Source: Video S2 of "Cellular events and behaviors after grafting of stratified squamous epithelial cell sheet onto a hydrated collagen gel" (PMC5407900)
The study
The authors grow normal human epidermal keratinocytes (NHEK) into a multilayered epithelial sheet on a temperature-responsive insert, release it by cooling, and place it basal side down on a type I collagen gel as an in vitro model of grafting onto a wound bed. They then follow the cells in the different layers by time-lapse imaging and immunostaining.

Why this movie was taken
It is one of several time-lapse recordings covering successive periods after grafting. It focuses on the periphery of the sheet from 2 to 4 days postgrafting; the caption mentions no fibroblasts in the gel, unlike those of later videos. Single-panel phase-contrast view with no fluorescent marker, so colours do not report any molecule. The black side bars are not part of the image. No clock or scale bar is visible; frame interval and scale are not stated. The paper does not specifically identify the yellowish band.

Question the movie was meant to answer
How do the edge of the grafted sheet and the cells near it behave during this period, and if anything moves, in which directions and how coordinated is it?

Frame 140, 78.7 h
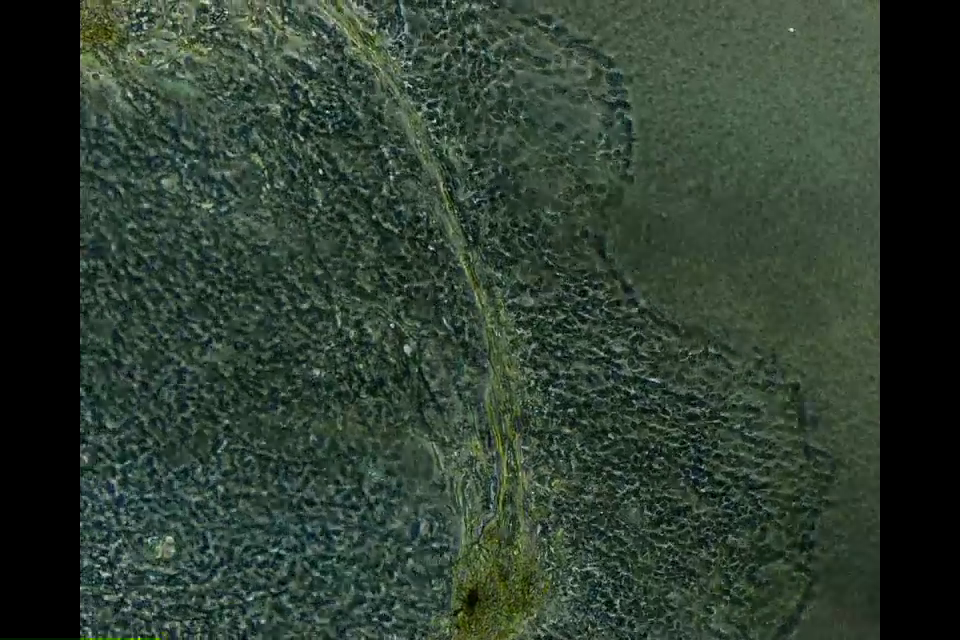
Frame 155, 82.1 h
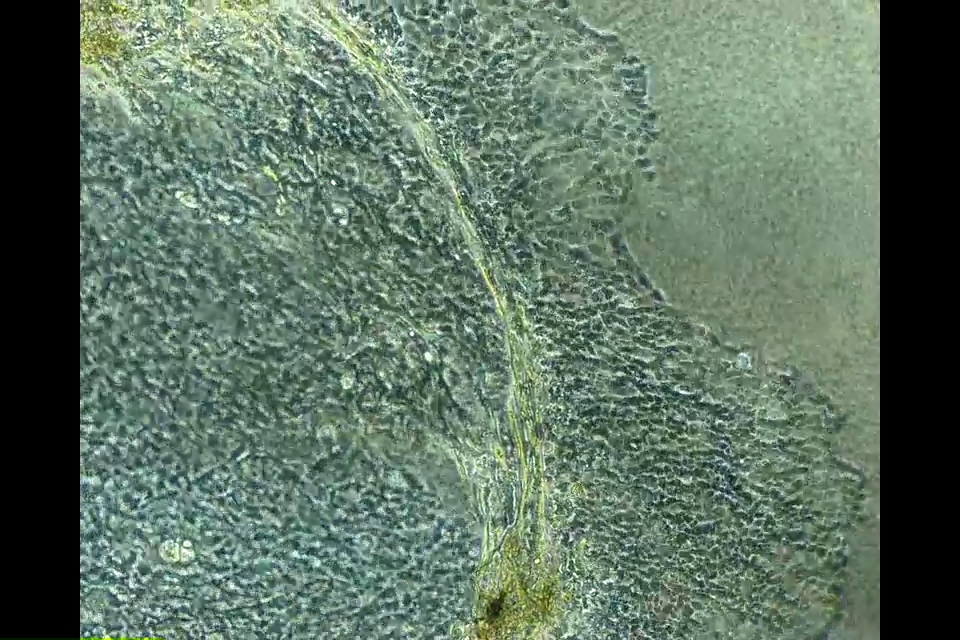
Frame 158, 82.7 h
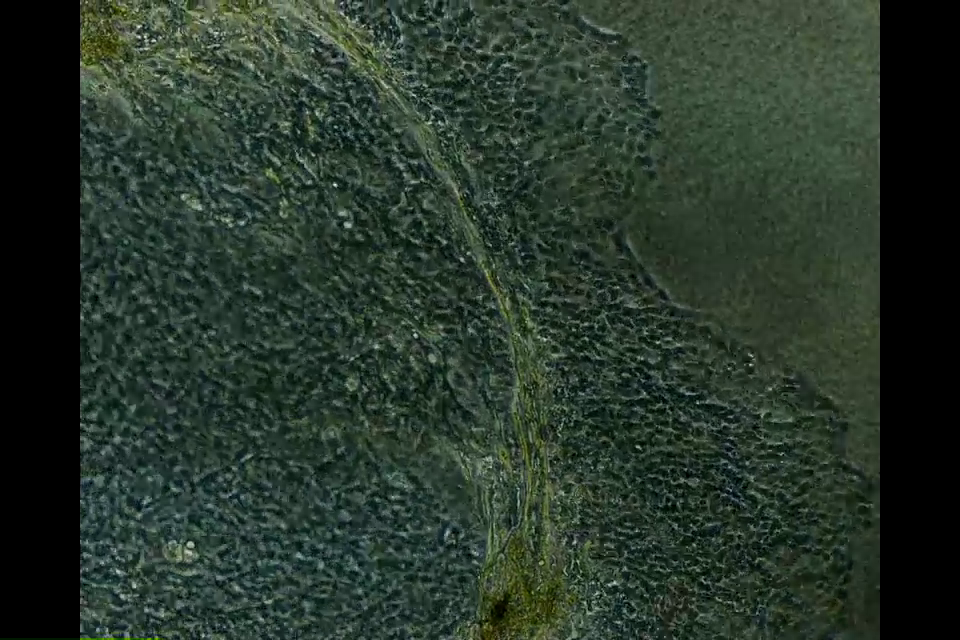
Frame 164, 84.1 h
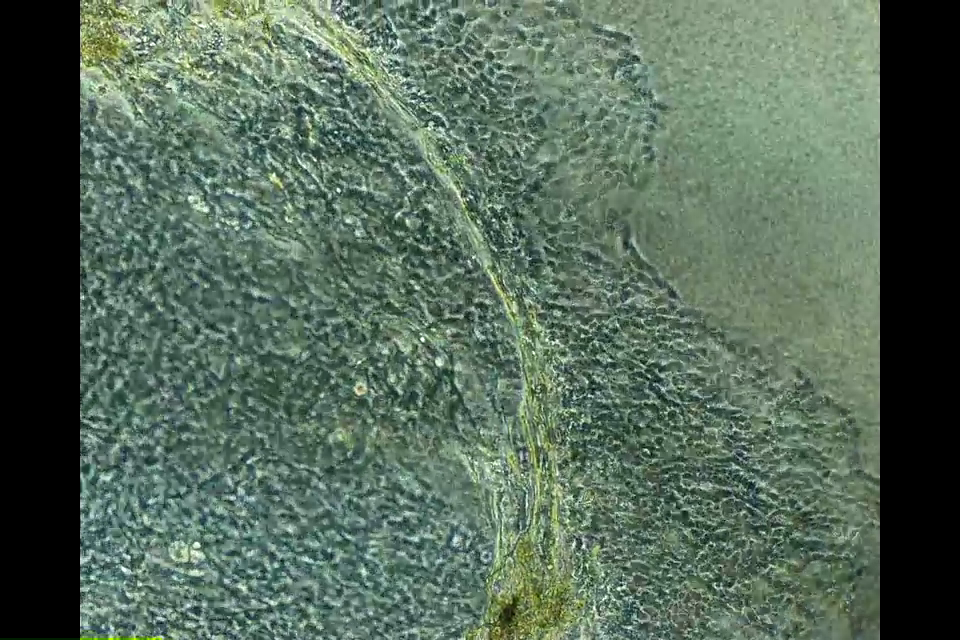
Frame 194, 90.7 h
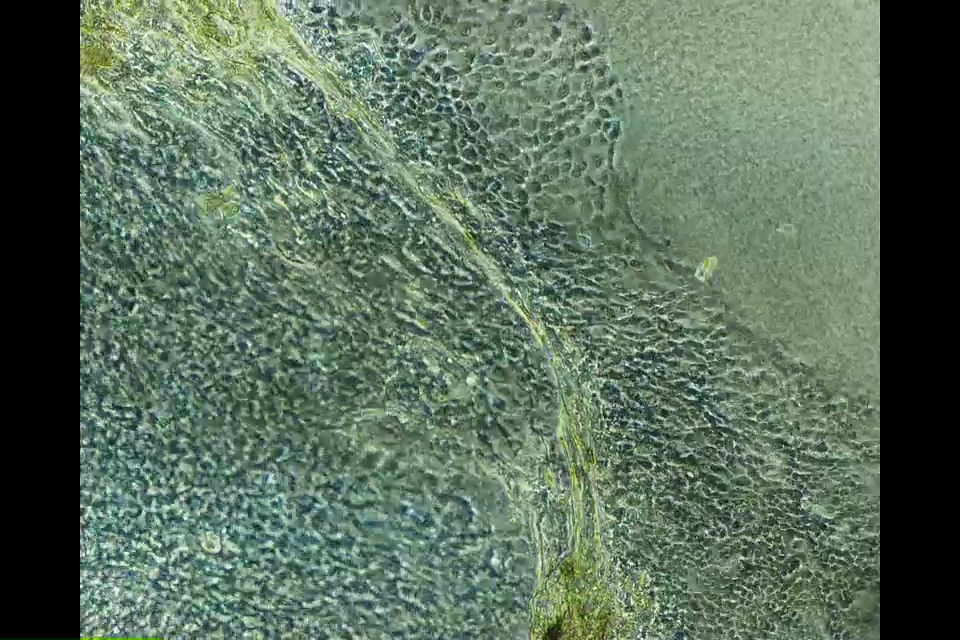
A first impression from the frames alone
Counter-drift and local turning precede stretching and retreat of a lobe. Seen: cells in the upper lobe drift opposite to the band from about 76 h and turn like an eddy by 84 h; the lobe is then stretched while its rim holds, and the rim withdraws from about 87.5 h. Meanwhile the lower margin advances. Inference: the shear could be an early sign of lost local traction, or the circulation may itself misalign the pulling cells so that the rim can no longer resist inward tension. A retreating convex outgrowth is unexpected if grafted sheets simply spread.

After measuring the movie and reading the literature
Skin-sheet lobe turns from inside, then retreats
In one filmed skin-cell graft, one outgrowing lobe of the margin changed its direction of travel from the inside outwards over about a day, so that it briefly looked like an eddy while its rim held, and then it was drawn back while the margin lower down kept advancing; why it retreated was not tested.

Limits first. This is one lobe in one movie, cut by the top of the field. Traction, cell polarity and layer identity cannot be measured, so no cause of retreat is tested here.

What happens. Between three and four days after grafting, the apron beside the yellowish band forms two lobes. The lower one keeps spreading. The upper one spreads until about 83 h, stands until about 87 h and then withdraws about 80 px (roughly 0.2 mm) in 8 h. True sampling is about 40 min, and motion was measured against bare gel.

The first reader's events are real. Inside the lobe, cells drift upward from about 73-76 h against the downward-moving sheet. Turning rises from 78.6 h and peaks at 83.9 h, about forty times the gel background. The rim withdraws last. Stretching, however, comes before the turning (73-75 h) as well as at its end.

What the eddy may be. In the upper strip of the lobe (7 of 28 rows tested) the strongest upward drift moves outward several times faster than the tissue; lower rows do not show this. Inward motion fills the lobe's interior at 82.2 h, before the eddy peaks and 4-5 h before the rim gives way. I read the eddy as a lag between an inside that has turned and a rim that has not. Against this, turning begins to rise before the interior reverses.

Does shear foretell retreat? Turning rose before withdrawal in both stretches of margin that withdrew, the lobe and its neighbour. A third stretch had moderate vorticity for hours without retreating, then stopped later with little. The stretches are connected, and a retreat spreading along a margin makes shear beside it, so this neither proves nor excludes the first reader's idea. A pull from the contractile upper-left sheet, which turns inward at the same time, is my preferred cause, by inference. Gel next to the rim is not drawn inward with the lobe. An apparent outward shift of uncovered gel failed its control and is withdrawn.

Elsewhere. None of four independent movies shows the sequence: S1 and S5 shrink, S4 and S6 advance.

The record. The authors report forward and backward movement, and Fig. 4B plots this eddy unnamed. Fig. 7 draws inward pull by upper layers. Vortices and edge-to-bulk velocity waves are known in spreading epithelia. What is left is one example of an inside-to-rim turn before withdrawal, which several lobes with traction beads could test.

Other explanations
1. First reader: circulation misaligns pulling cells and so causes retreat, about 15%. For: counter-drift and vorticity onset precede withdrawal in 2 of 2 withdrawing stretches (this overturns my earlier statement that the neighbour lacked counter-drift). Against: interior reversal precedes peak vorticity; stretch y300-370 had 0.07/h without retreat and later stopped with little vorticity. A retreat front moving down a margin must itself create shear beside it. Polarity not measured.

2. Early loss of rim traction, about 15%. For: the rim holds, then follows quickly. Against: the inside moves first, and the rim is still fast and coherent at 83.9 h. Not separable without traction data.

3. Gel dragged inward with the lobe, below 5%. Gel 40-100 px outside the rim moves 0.1 px or less per step in nearly all sampled steps, cells 5-7 px (frame 152 spoiled by failed rim detection). Near and far gel shift alike, (9,6) and (8,6) px, 83.9-95.3 h (correlation about 0.39). Gel beneath the cells is not visible.

4. Stage drift, repeated frames or focus, below 3%: gel subtracted, one image per hold, lower apron moved oppositely at the same time.

5. Medium or temperature event behind the near-simultaneous switch, about 5%: medium changed every 2 days, times not given.

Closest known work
PMC5407900 (source, opened): same movie; reports backward motion and plots the eddy, but gives no sequence or cause.

PMC5990758 (nearest outside paper, opened at passages): velocity waves in epithelial monolayers, arising at the front and running BACKWARD into the bulk; it says experiments agree on this while some models predict forward waves. Same: a velocity change travelling faster than the cells. What is left as new: here the sweep runs from bulk to rim, is in the transverse component, and is seen once, in one strip.

PMC7498264 (opened at passages): large vortices in expanding monolayers from polarity-flow feedback; their boundary zone keeps moving radially, so vortices need not lead to retreat.

Abstract only: PMC8786814 (traction against contractility decides wetting or dewetting), PMC4109844 (waves of directionality), PMC6110746 (followers' mechanics precede leader behaviour at the margin).

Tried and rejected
WITHDRAWN: the patch of gel imaged before cover and after uncovering, which seemed to shift outward. Its control failed: bare-gel patches far from the rim (x760) give similar offsets and the values jump between two solutions at correlations of about 0.3. It supports nothing.

CORRECTED: my statement that the neighbouring margin reversed without comparable turning. Measured, y210-280 had vorticity up to 0.156/h and a weak upward drift first.

Fixed-threshold rim detector failed after 80 h, replaced. First PIV run printed no flow output, redone by FFT. Lobe vorticity at 61-66 h (0.05-0.06/h) not used: the zone was 1-3 vectors wide and straddled the rim. The permutation p values in a check are generous, because neighbouring windows overlap. PIV of S4 and S6 discarded once no bare gel remained. Searches on dewetting, edge vortices and keratinocyte edge reversal gave no match; a limited search.

